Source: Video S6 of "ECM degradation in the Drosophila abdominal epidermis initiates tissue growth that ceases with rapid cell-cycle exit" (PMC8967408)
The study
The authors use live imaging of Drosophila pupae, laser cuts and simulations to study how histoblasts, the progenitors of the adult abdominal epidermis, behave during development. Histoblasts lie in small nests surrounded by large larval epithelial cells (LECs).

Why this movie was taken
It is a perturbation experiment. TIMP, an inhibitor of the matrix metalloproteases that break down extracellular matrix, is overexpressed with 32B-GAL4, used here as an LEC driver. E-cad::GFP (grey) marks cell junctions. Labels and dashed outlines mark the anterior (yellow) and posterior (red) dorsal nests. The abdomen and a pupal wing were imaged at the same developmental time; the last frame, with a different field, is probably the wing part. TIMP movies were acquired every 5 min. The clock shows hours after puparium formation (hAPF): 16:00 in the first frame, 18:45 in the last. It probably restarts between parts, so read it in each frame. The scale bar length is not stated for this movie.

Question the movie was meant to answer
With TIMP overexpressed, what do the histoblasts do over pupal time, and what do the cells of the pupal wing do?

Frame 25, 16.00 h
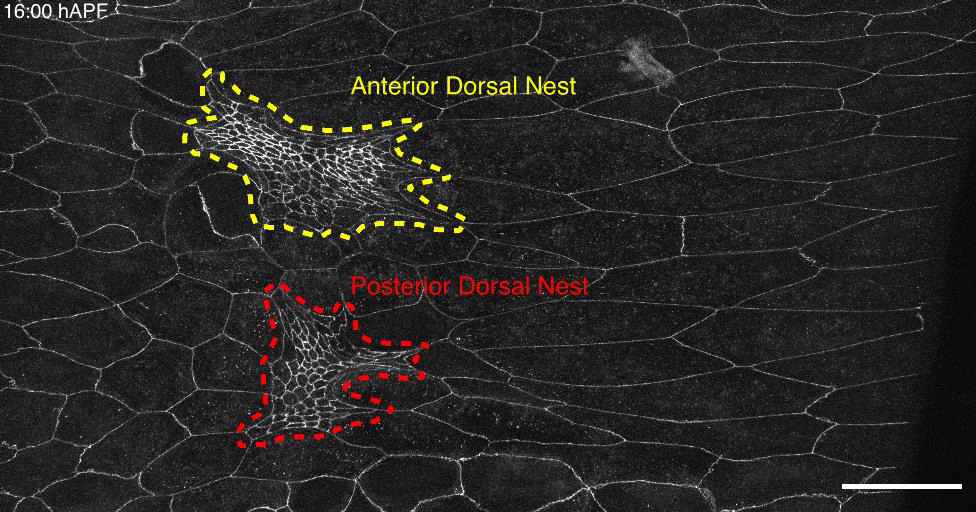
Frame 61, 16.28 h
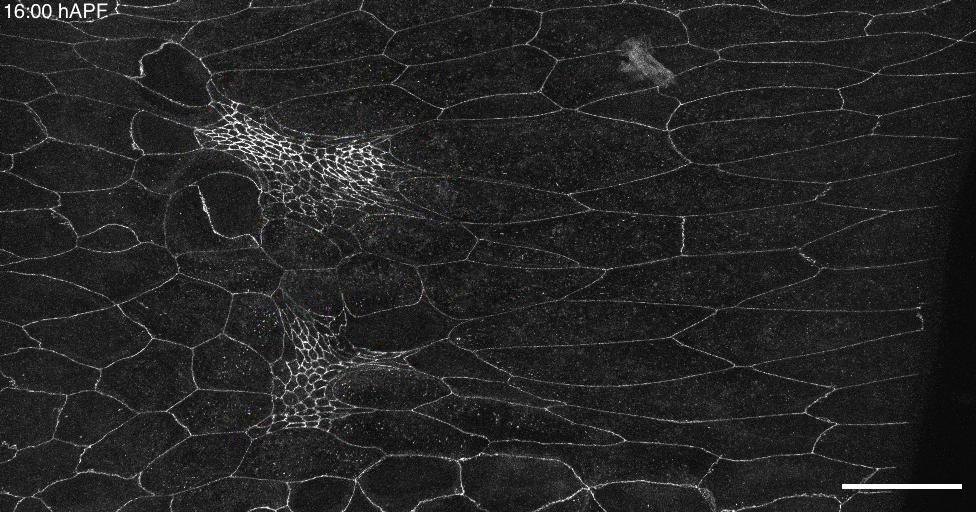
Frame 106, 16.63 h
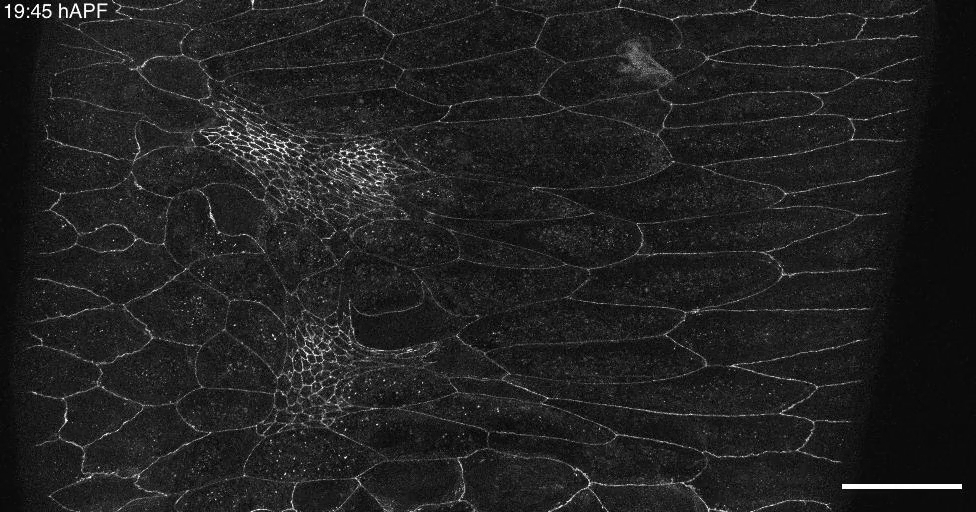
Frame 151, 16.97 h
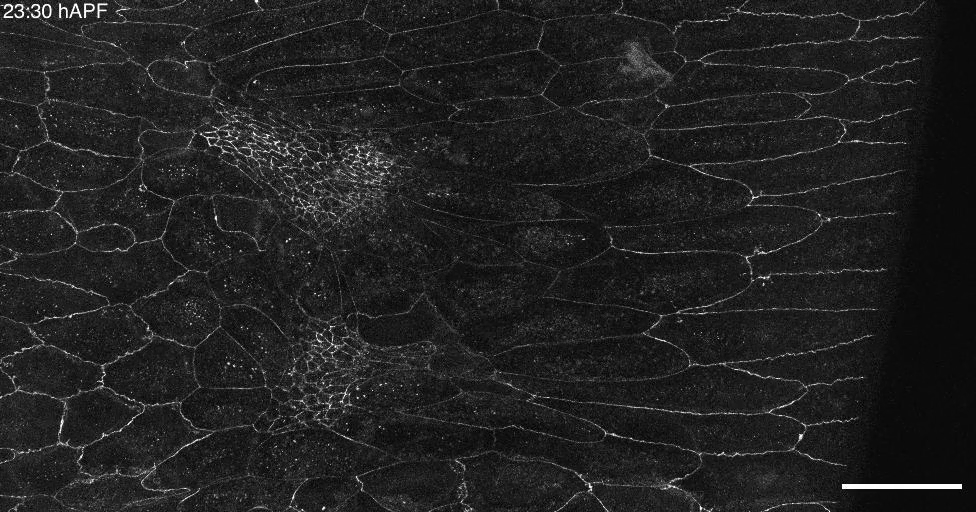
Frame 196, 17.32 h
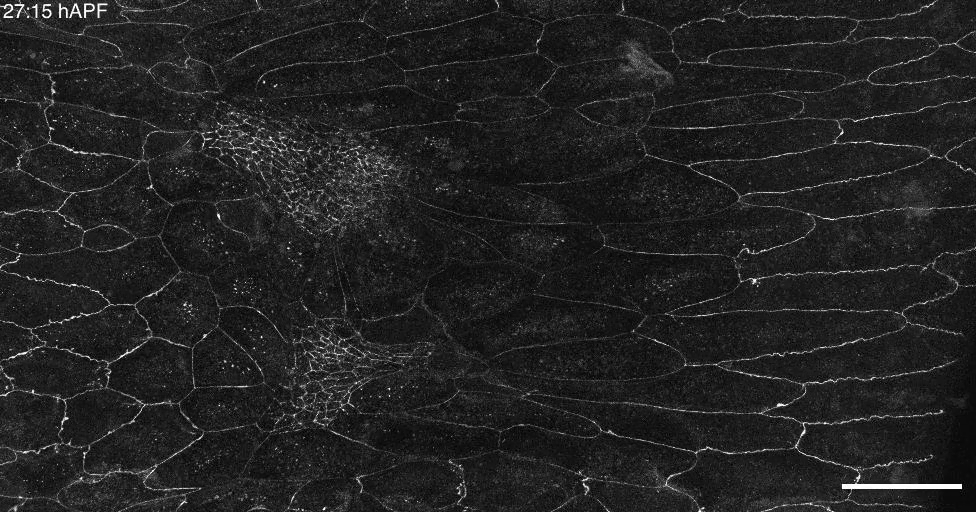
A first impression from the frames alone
Histoblast division appears lost together with spreading, although TIMP was driven with an LEC driver. Seen: no mitotic rounding in the nests while junctions are sharp, and no gain in footprint; the notes report repeated rounding in the unperturbed movie between 16:20 and 17:20. Established: TIMP is a secreted protein, so it can act beyond the cells that make it. Inference: LEC-derived TIMP may impose a non-autonomous brake on the histoblast cell cycle, through confinement, reduced basal growth-factor access or altered signalling. That differs from simply blocking movement.

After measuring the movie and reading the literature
Abdominal precursor cells stop dividing under TIMP
When a blocker of matrix breakdown is driven in the larval skin of a fly pupa, the adult precursor cells neither divide visibly nor spread, which is the point the source paper already makes with this same movie.

First, what this movie cannot test: it has no nuclear marker, no map of the driver and no cell-cycle manipulation. It is also the only TIMP time-lapse opened, so the count concerns one pupa and two nests. 

In normal pupae, histoblasts pause after their early rapid divisions and restart near 15-16 hAPF, as their nests push aside the larval cells. In this TIMP pupa neither nest visibly restarts. Frames 61-106 cover 16:00-19:45 hAPF. A detector for large round cells gave 31 candidates in 5,719 TIMP cell-frames; I viewed all of them and 0 of 31 is a mitosis. In wild-type Video S2, 35 short-lived hits in 10,779 cell-frames included about 20 clear mitotic figures. The other 15 or so show that the detector is noisy, so the eye check matters. TIMP segments number 287 at the start and 278 at the end, with a rise to 329 between; wild type goes from 434 to 703. The TIMP footprint stays flat while wild type grows about 2.6-fold, partly by merging of nests. A stricter footprint threshold followed fading contrast in both movies and was dropped. The TIMP pupa's wing is still dividing. Late frames blur, and part of the anterior nest is too dense to resolve every cell, so I confirm the observation for the early window only. 

The non-autonomous reading is supported by the paper rather than by this clip. The mmp1 reporter is in LECs and not histoblasts, MMP RNAi with the same driver gives the same arrest, collagen IV persists under TIMP, and TIMP nests at 16 hAPF have the cell number of the normal pause. How matrix holds the cycle is untested. Confinement has real support, since external resistance is about threefold higher in TIMP at 16 hAPF. Against it, cycle time did not follow cell area in wild type, and early matrix loss by MMP1 did not raise cell number. Ligand access is plausible because EGFR is needed for G2/M in this phase. Driver activity in histoblasts is not excluded; Methods call it LEC-specific. 

The authors made Video S6 to show this result and say so; they discuss nearly the same mechanisms. Their genotype table even lists a FUCCI stock under TIMP, for a panel absent from the published figure. The finding is in the source paper, and interest is low.

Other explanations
(1) Mechanical confinement first, division lost as a result, about 0.25. For: fitted external resistance is far higher in TIMP (about 215 against 75 at 16 hAPF, about 210 against 15 at 26, read from Fig 4K). Against: no dependence of cycle time on cell area in wild type, tension similar to wild type, and low resistance in MMP1 pupae without extra cells. The clip cannot order the two, both being lost from its first frame. This overlaps with the main explanation (retained matrix), differing in the step. 
(2) Driver active in histoblasts, about 0.15. Methods call 32B-GAL4 LEC-specific; I found no expression map in the passages read or by search. Not excluded. 
(3) General sickness or delay, about 0.1. Against: wing divides, pupae reach pharate stage with normal head, thorax and wings. If the driver is LEC-only, the wing tests health and stage only. 
(4) Mitoses missed: about 0.05 before 20 hAPF, higher in the dense anterior-right patch and after 24 hAPF. 
(5) Control mismatch: Video S2 is wild type, not 32B>HA with the 18 to 25 C shift. The paper's Fig 5C uses HA, which makes this unlikely as the cause.

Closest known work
PMC8967408 (opened; the source): same movie, same result and same LEC-to-histoblast reading. Nothing observational is left as new; only forced cell-cycle entry under TIMP is untested in what I read. PMC2672598 (opened, passages): egfr clones fail in pupal stage 2, at G2/M, rarely showing mitotic figures; no matrix manipulation in those passages. PMC13728232 (opened, passages): Timp in wing-disc neighbours keeps collagen IV and blocks shape change, not division; says ECM disassembly by neighbours triggers abdominal proliferation. PMC11472926 (opened for a driver search only): cites the source. PMC4538364 (abstract only): miR-965 via string and wingless controls histoblast proliferation.

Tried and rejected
A real TIMP division: all 31 candidates viewed, 0 accepted. My first statement that the wild-type hits were mostly mitoses rested on 10 of 35; viewing all 35 lowers it to about 20. Stricter footprint threshold: follows contrast loss, dropped. First segmentation over-cut LECs, replaced. Hook-like bright marks in TIMP cells: probably the E-cadherin internalisation the paper mentions (inference). Driver map: none found.

